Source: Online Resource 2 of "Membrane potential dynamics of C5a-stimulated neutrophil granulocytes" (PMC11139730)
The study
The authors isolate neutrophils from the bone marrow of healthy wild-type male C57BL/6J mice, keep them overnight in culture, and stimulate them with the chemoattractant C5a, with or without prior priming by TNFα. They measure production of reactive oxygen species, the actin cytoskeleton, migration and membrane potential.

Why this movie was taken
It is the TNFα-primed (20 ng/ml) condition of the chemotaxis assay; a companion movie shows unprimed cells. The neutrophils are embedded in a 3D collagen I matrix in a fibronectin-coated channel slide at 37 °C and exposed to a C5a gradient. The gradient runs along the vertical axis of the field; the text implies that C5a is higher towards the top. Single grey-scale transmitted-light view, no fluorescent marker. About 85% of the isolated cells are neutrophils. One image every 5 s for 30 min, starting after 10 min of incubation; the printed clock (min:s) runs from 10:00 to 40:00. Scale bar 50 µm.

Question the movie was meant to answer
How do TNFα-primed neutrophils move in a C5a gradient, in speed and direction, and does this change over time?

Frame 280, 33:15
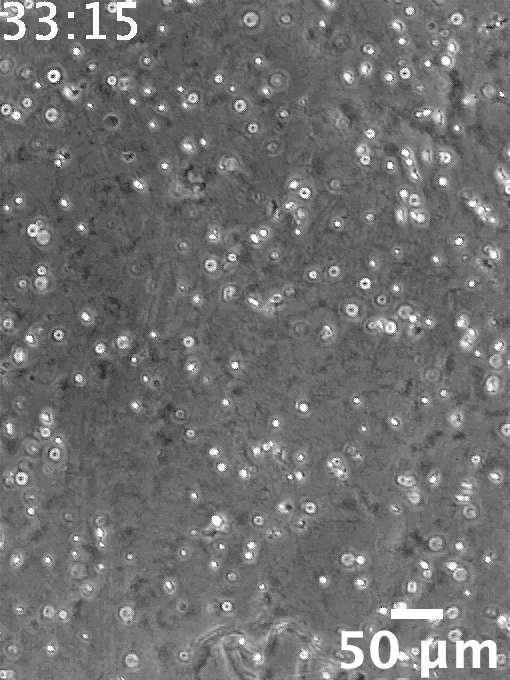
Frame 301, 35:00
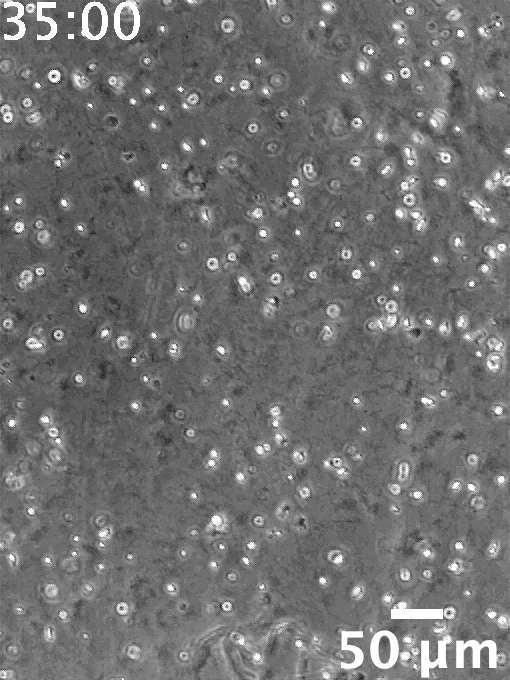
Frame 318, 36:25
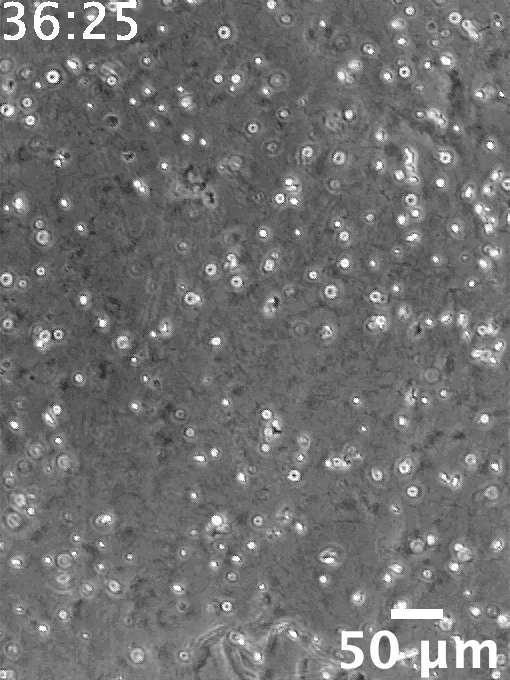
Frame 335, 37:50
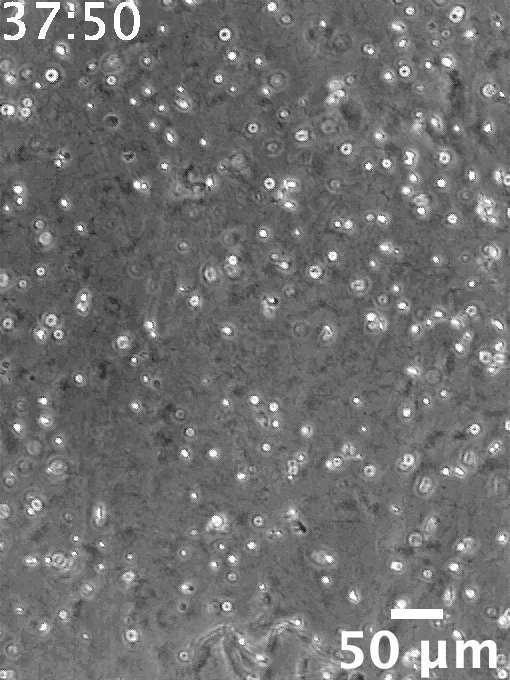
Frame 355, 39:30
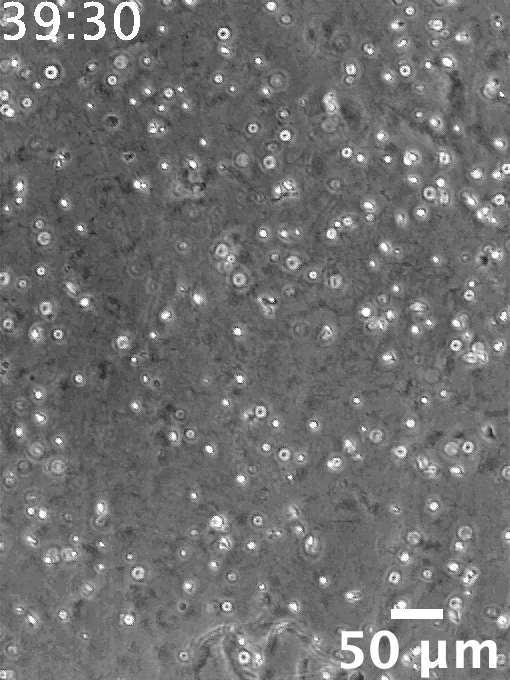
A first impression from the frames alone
A small neutrophil cluster forms late at the dark body and persists for minutes. Two or three bright cells climb into this spot around 33:00–34:00. A group of roughly two to four bodies is then present there in every sampled frame to 40:00, with dark streaks inside it, while cells elsewhere keep climbing. This contrasts with the 15–60 s pauses in my notes. A second dark body with persistent bright material beside it appears at the left edge of the close-up around 16:50–18:30, just after several cells crowded there, and remains to the end. The idea is inference: dark bodies could act as local stopping sites through adhesion, phagocytic interaction or a small LTB4-driven swarm. My earlier test found no attraction toward stationary cells in general, but it did not treat dark bodies as a separate class.

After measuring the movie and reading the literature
A small late neutrophil group, probably ordinary stopping
In one spot of one movie, two to three migrating white blood cells stay together for about six minutes near a flat dark cell, but most measurements around six such dark cells show no extra stopping or attraction, and the dark cell appears to reach the group only after it has formed.

What speaks against my reading comes first. Three of six dark bodies have a persistent cell group within 30 µm; displaced tracks give 0.6–1.0, and none of 24 null runs reached three. One of the three is the case that prompted the question, and dark bodies' bright margins can be counted as cells, so this is a weak lead, but a real one. Slow movement within 20 µm is also somewhat raised (0.24 against 0.16, P=0.07). Tests of cause (adhesion or BLT1 blockade, death or phagocyte label) cannot be run.

The event itself is real, once in one primed movie. Bright cells climb to about (290,192), slow at frames 281–290, and two to three bodies remain to the end, about six minutes. Only one of the three members passes a strict arrest test; another keeps shifting within the group and the third track is lost.

The first reading needs three corrections. The cells slow some 10–30 µm from the dark body, which then appears to shift about 15 µm towards them; it is hidden for about two minutes. Two of five cells followed there leave. And long halts are not special to the site: after removing identity handovers, 49 of 265 mobile tracks halt for at least three minutes and 21 for at least five; the unprimed movie has 26 and 6 of 445. More halting in this one primed field fits the paper's report of impaired migration, but is one field per condition.

Most direct tests around the six dark bodies are negative. Residence, slow fraction and approach angle within 30 µm match random points (P 0.77, 0.49, 0.26). Cleaned arrests near them match expectation (3 of 49 within 20 µm, 2.5 expected). Across the field, groups lasting five minutes are no more common than with displaced tracks, also when merging is imitated (7 against 7.4).

I therefore favour ordinary halting of primed cells coinciding in a crowded projection (about 60%), with contact adhesion the main rival (about 27%). A flattened adherent neutrophil is a sufficient identity for the dark body, inferred from the paper's text and Fig 3a. A swarm is poorly supported: no directed approach, no sustained growth, cells leave.

Fig 4 plots only pooled tracks, chemotaxis index and speed. Slowing on contact with clustered neutrophils (PMC7372224), transient clusters (PMC8298094) and late joining by other myeloid cells (PMC8152805) are known. What remains new is one partly hidden shift of one dark body.

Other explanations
(a) Contact arrest or homotypic adhesion among primed cells, including a local effect of dark cells: about 27%. For: 3 of 6 dark bodies beside a persistent group, the 20 µm trend, and more arrests in the primed movie. Against: no excess of arrests, residence or approach; field-wide groups at null level. Needs adhesion blockade and more fields; cannot be run.
(b) LTB4 swarm or recruitment by a dying body: about 4%. For: the dark body's late shift resembles delayed joining. Against: random approach angles, bright area falls back at the end, cells leave. Needs BLT1 blockade and a death label; cannot be run.
(c) Phagocytic interaction with a macrophage or monocyte: about 5%. No engulfment seen; needs a label; cannot be run.
(d) Overlap in depth without contact: cannot be excluded in one projected plane; part of the best explanation.
(e) Codec, drift or duplicate-frame artefact (about 1%): a check shows no drift or repeats. The remaining few per cent are unassigned.

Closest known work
Nearest: PMC7372224 (passages read): in zebrafish wounds, neutrophils slow abruptly on contact with necrotic tissue or clustering neutrophils. Same idea; differs in having a wound, calcium signal and directed recruitment.
PMC11139730 (source, passages and three figures read): flattening and adhesion of primed cells; no groups reported in what I read.
PMC8298094 (passages read): zebrafish swarms around a pioneer cell, with transient clusters under 1 h; wound-driven and growing.
PMC8152805 (passages read): macrophages and monocytes assemble around a neutrophil cluster after a delay; same order as the dark body's late shift, but over 60–75 min at a wound.
PMC4965216 (passages read): homotypic aggregation of human neutrophils with impaired collagen entry, induced by anti-CD13.
PMC9038224 (review, passages read): GRK2-controlled arrest, and cells leaving clusters.
PMC10777075 and PMC13673283 (opened, few passages returned): swarming on a chip; K+ channels and LTB4 secretion.
What is left as new: only the single late shift of the dark body.

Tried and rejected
The automatic dark-minimum tracker lost the dark body and jumped to a fixed smudge; replaced by hand-seeded snapping. The unfiltered count map was dominated by dense edges and static debris. The first arrest counts (72 of 265 and 67 of 445) contained identity handovers to static cells; 49 and 26 survive the check, and the apparent 5 of 59 arrests within 20 µm of dark bodies against 2.6 expected becomes 3 of 49 against 2.5. The first null ignored merging of touching cells and so gave too many groups; corrected in a check. A check returned no output and is not used. Limits: six hand-chosen dark bodies, 12 null runs per setting, coarse jitter, fragmented tracks, one field per condition. The residence values in a check were not cleaned of handovers.

